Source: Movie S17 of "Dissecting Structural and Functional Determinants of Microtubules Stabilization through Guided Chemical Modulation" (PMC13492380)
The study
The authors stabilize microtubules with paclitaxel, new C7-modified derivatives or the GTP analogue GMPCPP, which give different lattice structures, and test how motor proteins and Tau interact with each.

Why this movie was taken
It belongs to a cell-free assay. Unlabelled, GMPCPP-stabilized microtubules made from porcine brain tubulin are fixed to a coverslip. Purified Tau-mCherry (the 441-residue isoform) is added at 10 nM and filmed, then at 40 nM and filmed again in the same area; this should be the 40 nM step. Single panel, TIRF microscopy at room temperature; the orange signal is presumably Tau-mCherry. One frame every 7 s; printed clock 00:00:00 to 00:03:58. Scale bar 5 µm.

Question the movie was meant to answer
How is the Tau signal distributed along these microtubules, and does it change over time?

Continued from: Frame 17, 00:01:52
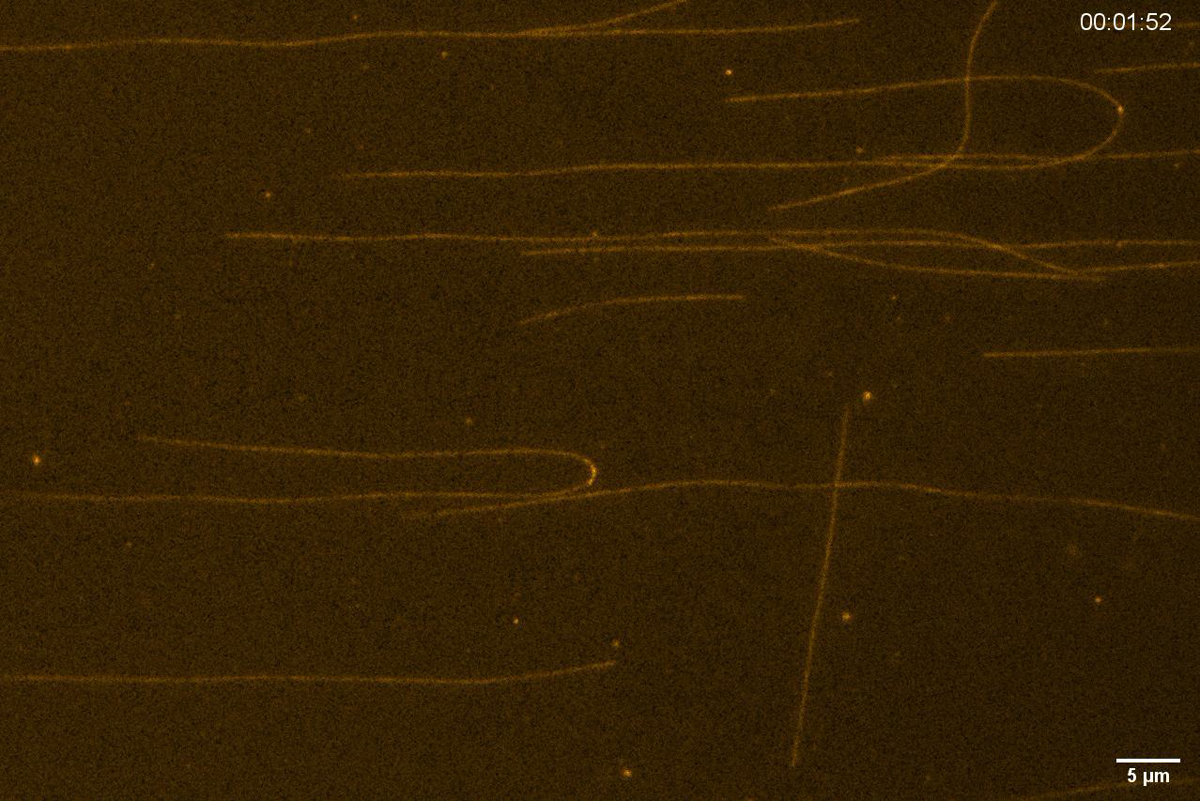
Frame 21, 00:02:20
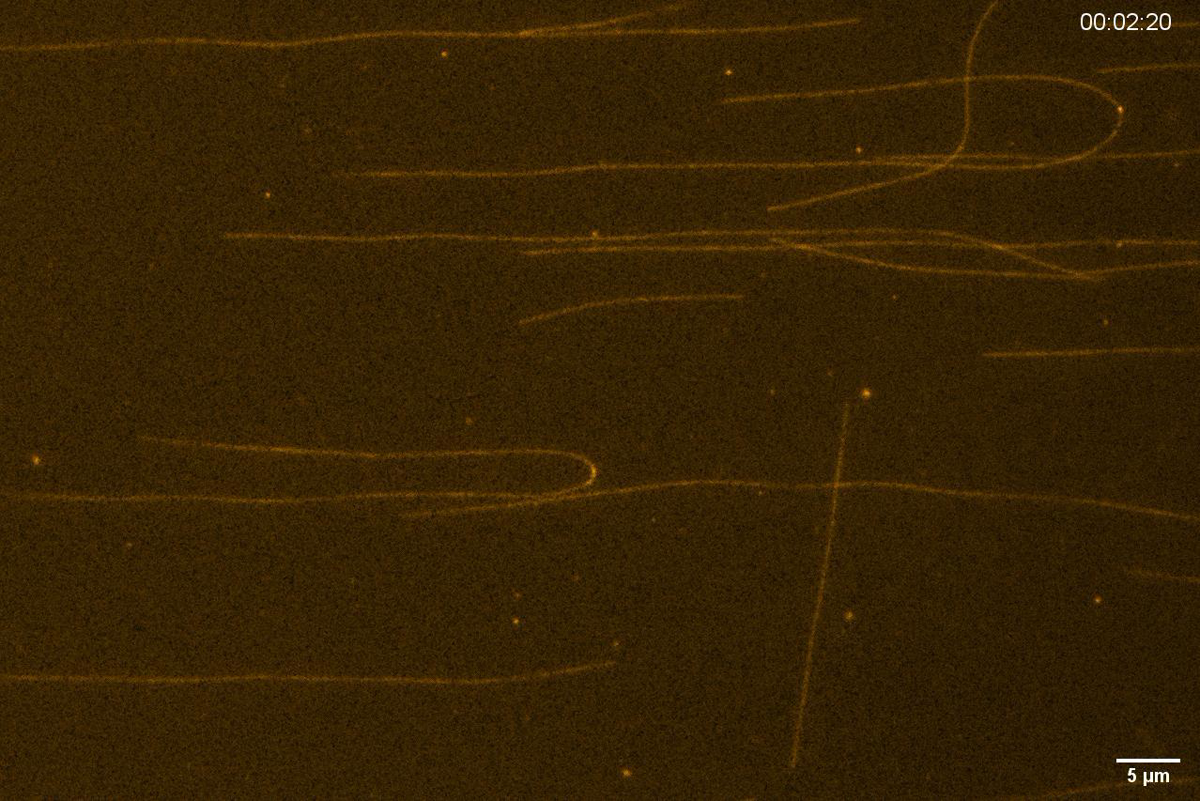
Tau stays spread in the same thin, nearly even coat on the GMPCPP microtubules for another 28 s, about two minutes after the suspected addition. No bright stretch nucleates or lengthens, so independent binding near balance remains the better reading, though molecular exchange is still unresolved.

Small Tau dots also persist on nearly straight lattice: one on the left half of the long filament in the central group, another toward its right side, which dipped at 00:01:52 and 00:01:59 and recovered. Neither spreads along the filament. Strong bending is therefore not needed for a compact dot, which supports reading the broader loop's dot as a small cluster or lattice defect. The hairpin's longer arc stays confined to its bend, with only flicker in its beading.

Two loosely held ends move. The Tau-bearing segment at the lower right returns by 00:02:13 and remains at 00:02:20. In the uppermost pair, the branch that bends away from its neighbour is fainter and about 0.5 µm closer to it at 00:02:20, as if its outer part had come loose from the glass. Faint Tau still marks the hairpin's lower tip, again arguing against shortening there.

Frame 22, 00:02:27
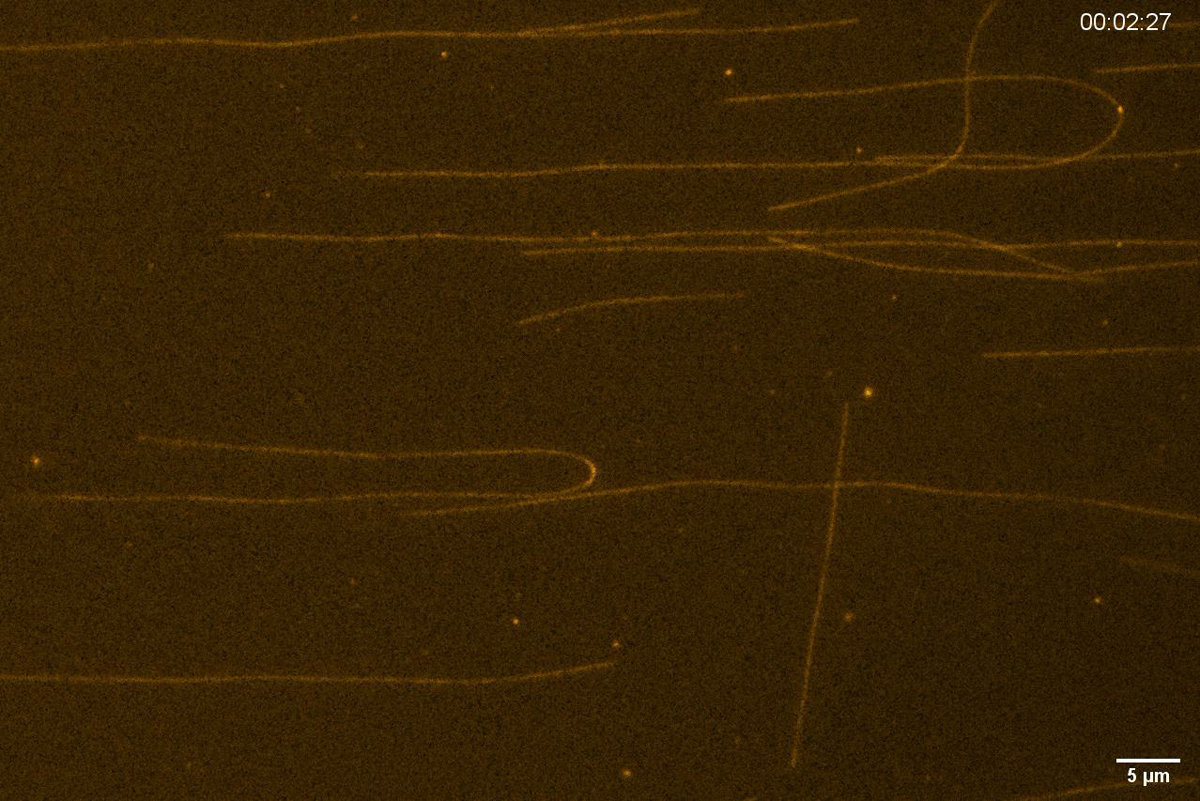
Tau's overall distribution holds steady over these 7 s while the branching microtubule of the uppermost pair swings toward its neighbour. Its outer part, which had bent away beyond the edge of the field, now runs straight, and its tip lies in view about 1.4 µm from the other filament. The point where the two diverge has not advanced, so the branch straightened rather than zipping up. A bent, elastic filament released from a contact on the glass would do this. Tau drawing the pair together is possible, but should have moved the junction along.

The coat stays thin and nearly even, with no sharp-edged patch forming. The hairpin keeps its dense arc and the broader loop its compact dot, so both sites still retain Tau locally without spreading it. The compact dot on the left half of the central group's long filament is weaker, and one of the dots stuck to glass dims too, which ordinary flicker could explain as well as Tau loss.

Several filament ends, including the hairpin's upper tip and the end beside the broader loop's lower arm, are clearer, probably because they lie closer to the glass. The faint segment at the lower right has shifted and tilted while its neighbours stayed put, supporting a loosely held end or fragment.

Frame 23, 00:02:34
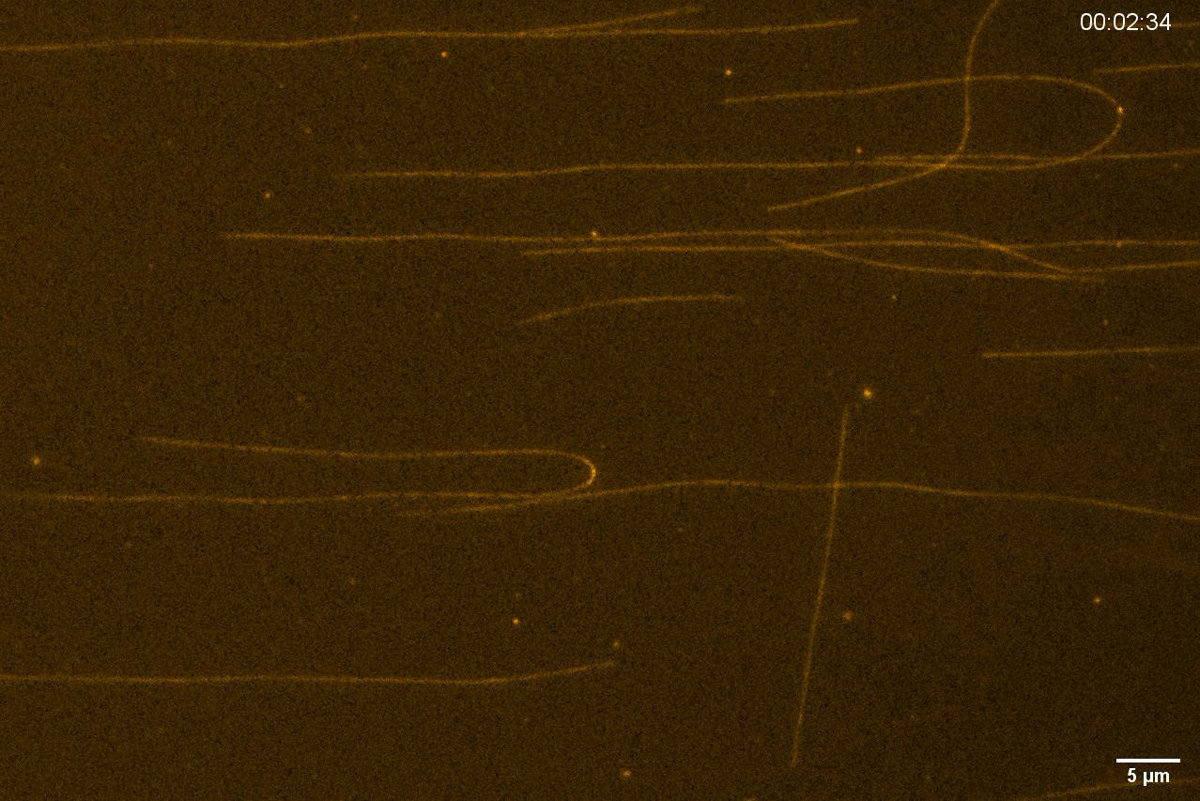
Tau's thin, nearly even coat on the GMPCPP microtubules did not visibly change over these 7 s. No sharp-edged patch forms, the hairpin keeps its dense arc, and the broader loop keeps its compact dot. In the uppermost pair, the branch that swung in holds its new, straighter pose.

The compact dot on the left half of the central group's long filament is bright again, so its weakening at 00:02:27 was probably flicker or a brief height change rather than lasting Tau release or bleaching. Some Tau could have left and been replaced at the same spot, but exchange is not resolved. The dot also sits toward the filament's upper edge, so a Tau cluster on the neighbouring glass remains possible.

The loose segment at the lower right has almost faded out, as expected if it is swinging out of the evanescent field. The upper tip of the steep filament and the end beside the broader loop's lower arm also dim again, while the hairpin's upper tip stays clear. Loosely held ends changing height explain these short-lived, opposite changes better than lattice loss or growth.

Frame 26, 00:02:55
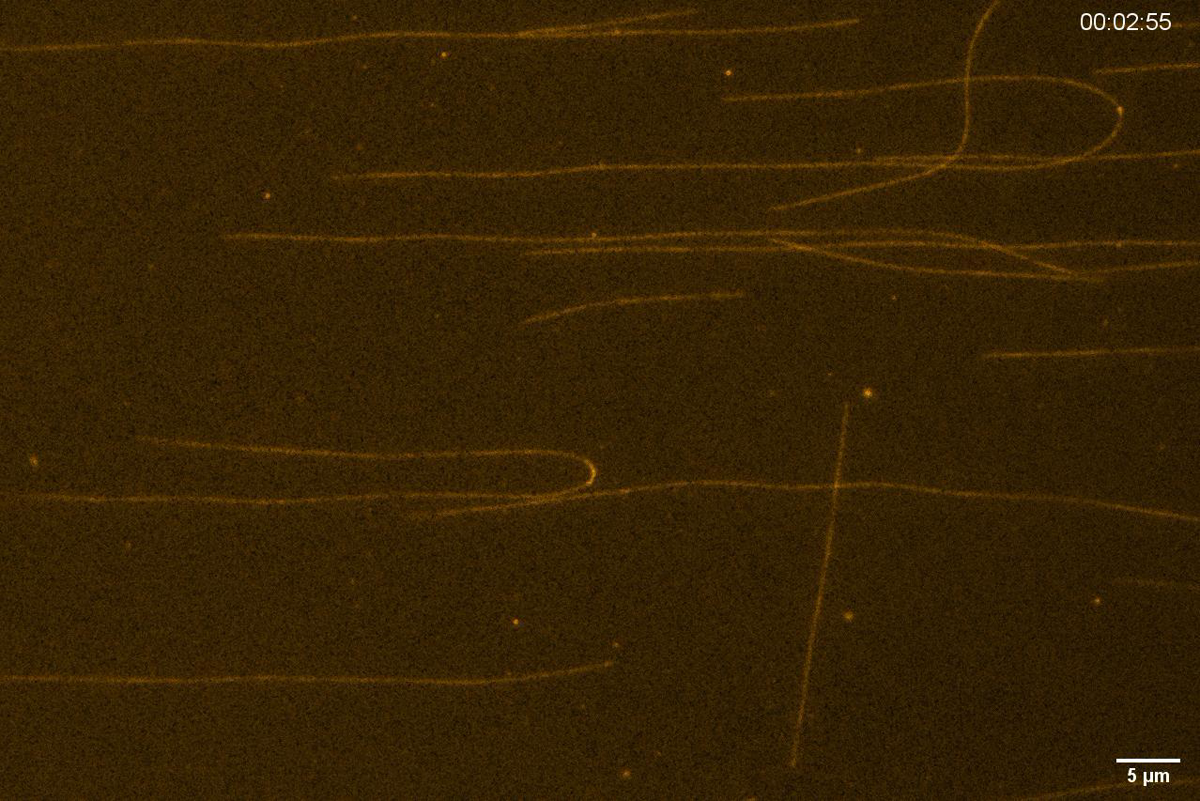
Tau's coat on the GMPCPP microtubules stays thin and nearly even for another 21 s, more than two and a half minutes after the suspected addition. No sharp-edged patch nucleates, and the hairpin's dense arc remains confined to its bend, which still favours independent binding near balance.

The compact dot on the left half of the central group's long filament falls back from its brief peak to its usual strength at 00:02:41 and 00:02:48, and is somewhat weaker at 00:02:55. This looks like flicker around a lasting site rather than progressive Tau loss. A few glass-stuck dots are also dimmer while the coat shows no matching loss. Small focus changes affect compact dots most strongly, although some trapped Tau may have detached or bleached.

The loose segment at the lower right is absent through 00:02:48 but faintly visible again at 00:02:55, probably because the same mobile end or fragment has swung back into the evanescent field. Anchored tips change little beyond flicker.

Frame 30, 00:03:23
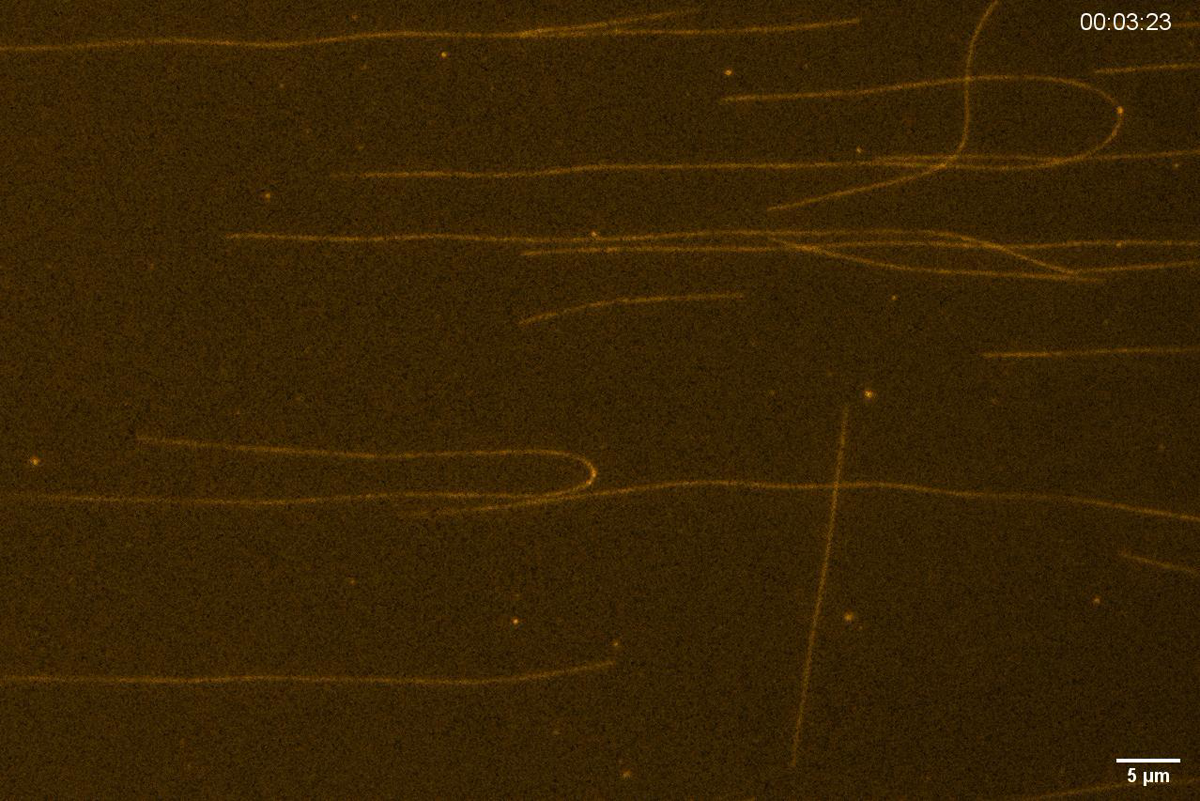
Tau's coat on the GMPCPP microtubules stays thin and nearly even for another 28 s, more than three minutes after the suspected addition. No sharp-edged patch has nucleated, so cooperative envelope growth remains unsupported, and independent binding near balance is still the simplest reading.

The hairpin bend keeps its denser Tau. It looks palest at 00:03:02, about a fifth below the previous frame, recovers by 00:03:09, and at 00:03:23 is only slightly pale, within its usual range. Such a dip and recovery suits flicker or a small height change better than Tau leaving the bend. The broader loop keeps its dot.

The loose microtubule end or fragment at the lower right is barely visible at 00:03:02 and 00:03:09. By 00:03:16 it reappears about 2 µm nearer the long filament above it, tilted and sharper, and it holds that pose at 00:03:23. It has probably swung closer to the glass and may have caught there. Tau marks it as soon as it is clearly visible, as expected if it was already coated in solution.

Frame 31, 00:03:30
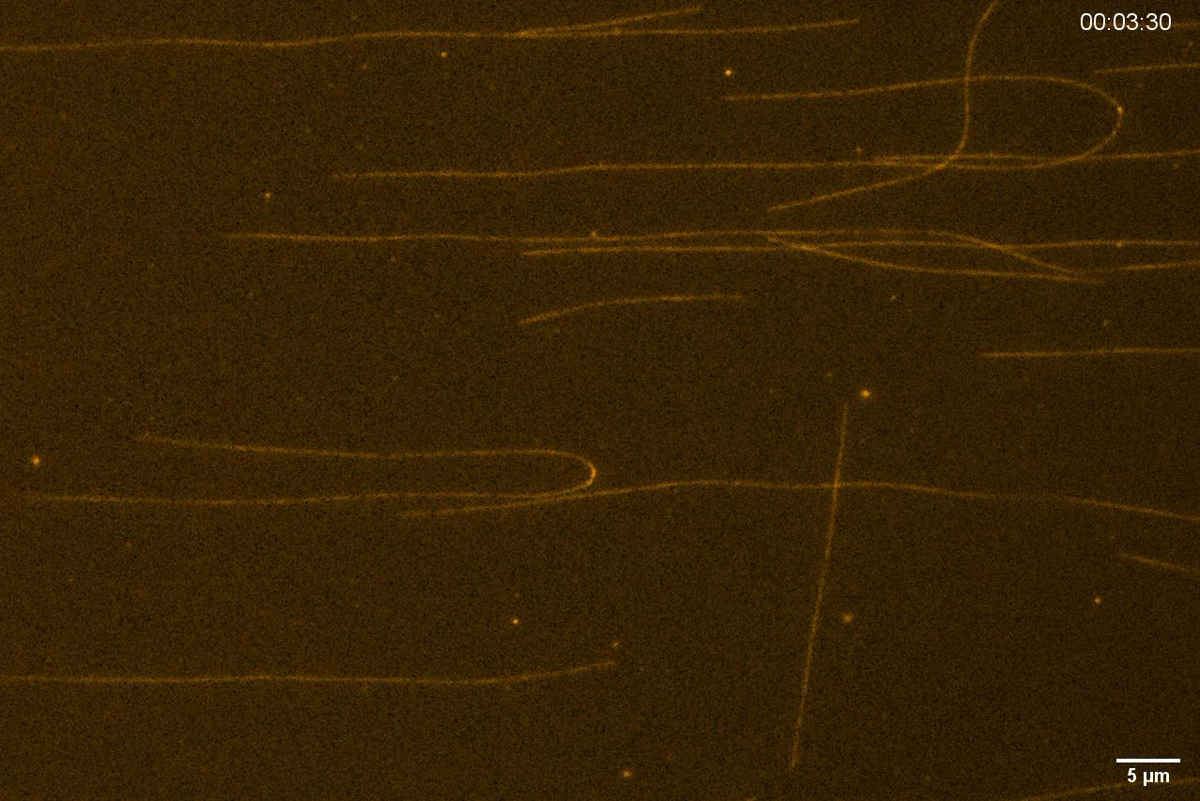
Tau keeps its thin, nearly even coat on the GMPCPP microtubules over these 7 s, and no sharp-edged patch forms, so independent binding near balance still fits.

The hairpin bend keeps its dense arc of Tau, with no lasting loss after the earlier pale frame. The broader loop's dot looks a little weaker, within its usual variation.

One filament in the central group has dimmed over roughly 2 µm just beyond where it meets its neighbour, while Tau remains on both sides. A microtubule held slightly off the glass near a crossing could fade this way. Local Tau release is possible, but a single frame cannot show it, and the lattice itself is unlabelled. The outermost stretch of the hairpin's lower arm also fades, as that loose tip has before.

The segment at the lower right keeps its pose for a third frame, strengthening the idea that it has caught on the glass.

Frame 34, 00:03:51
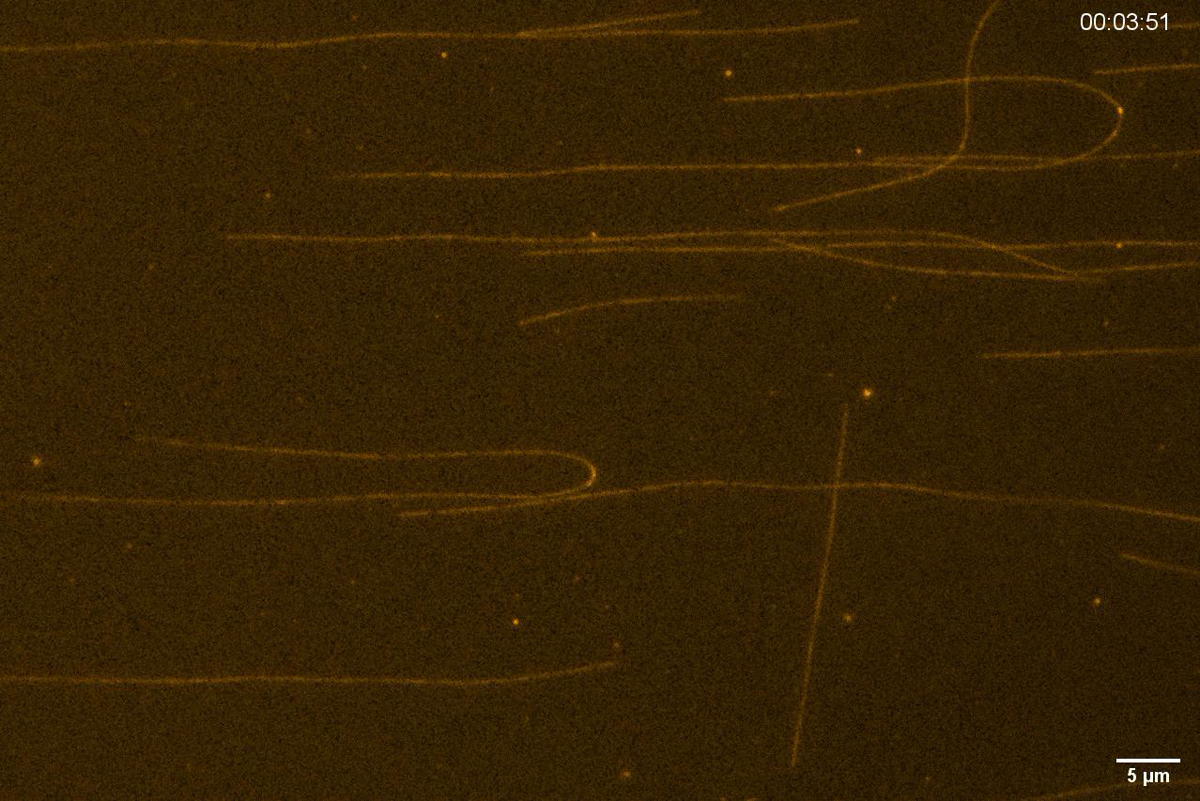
Tau stays in a thin, nearly even coat on the GMPCPP microtubules for another 21 s, and no sharp-edged patch has formed more than three and a half minutes after the suspected addition. Independent binding near balance remains the simplest reading, although exchange is still not resolved.

The dimmed stretch in the central group carries continuous signal again by 00:03:37 and keeps it. That one-frame loss fits a segment lifting near the crossing and settling back; local Tau release followed by rebinding remains possible. The hairpin's lower tip also regains its signal, again arguing against shortening.

The hairpin's arc is dense at 00:03:44 and slightly paler at 00:03:51, while the broader loop's dot is brighter than at 00:03:30. The dot toward the right of the central group's long filament reaches its brightest at 00:03:51, about half as strong again as 7 s before, without spreading along the lattice. A small Tau cluster may have joined it briefly. These sites vary in different directions, so they give no sign of a shared gain or loss of Tau. The segment at the lower right has now held its pose since 00:03:16, so it has probably attached to the glass.

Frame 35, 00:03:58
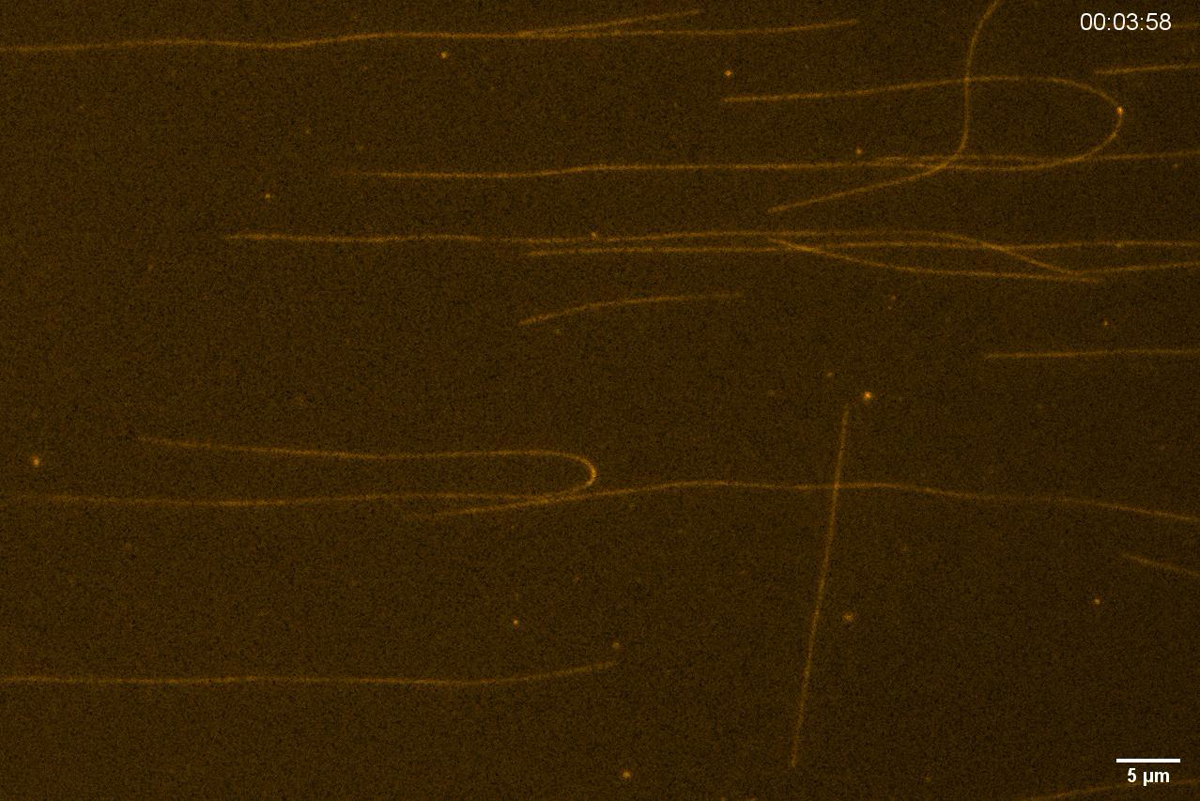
Tau ends the movie in the same thin, nearly even coat on the GMPCPP microtubules, almost four minutes in and with no sharp-edged patch at any time. That answers the movie's question: after the early rise, Tau's overall distribution does not visibly change. Independent binding near balance remains the simplest reading, and it suits a lattice that resists compaction, though neither exchange nor tubulin spacing was measured.

The compact dot toward the right of the central group's long filament drops in these 7 s from its brief peak to less than half, while the coat beneath it stays continuous. It was about as faint at 00:01:52 and 00:01:59 and recovered, so this need not be lasting loss. Tau that joined the dot a frame earlier may simply have left again.

The hairpin's arc and the broader loop's dot persist, so these local sites lasted throughout without seeding wider Tau growth. The hairpin's lower tip fades again, probably by lifting off the glass, while the lower-right segment keeps its pose.

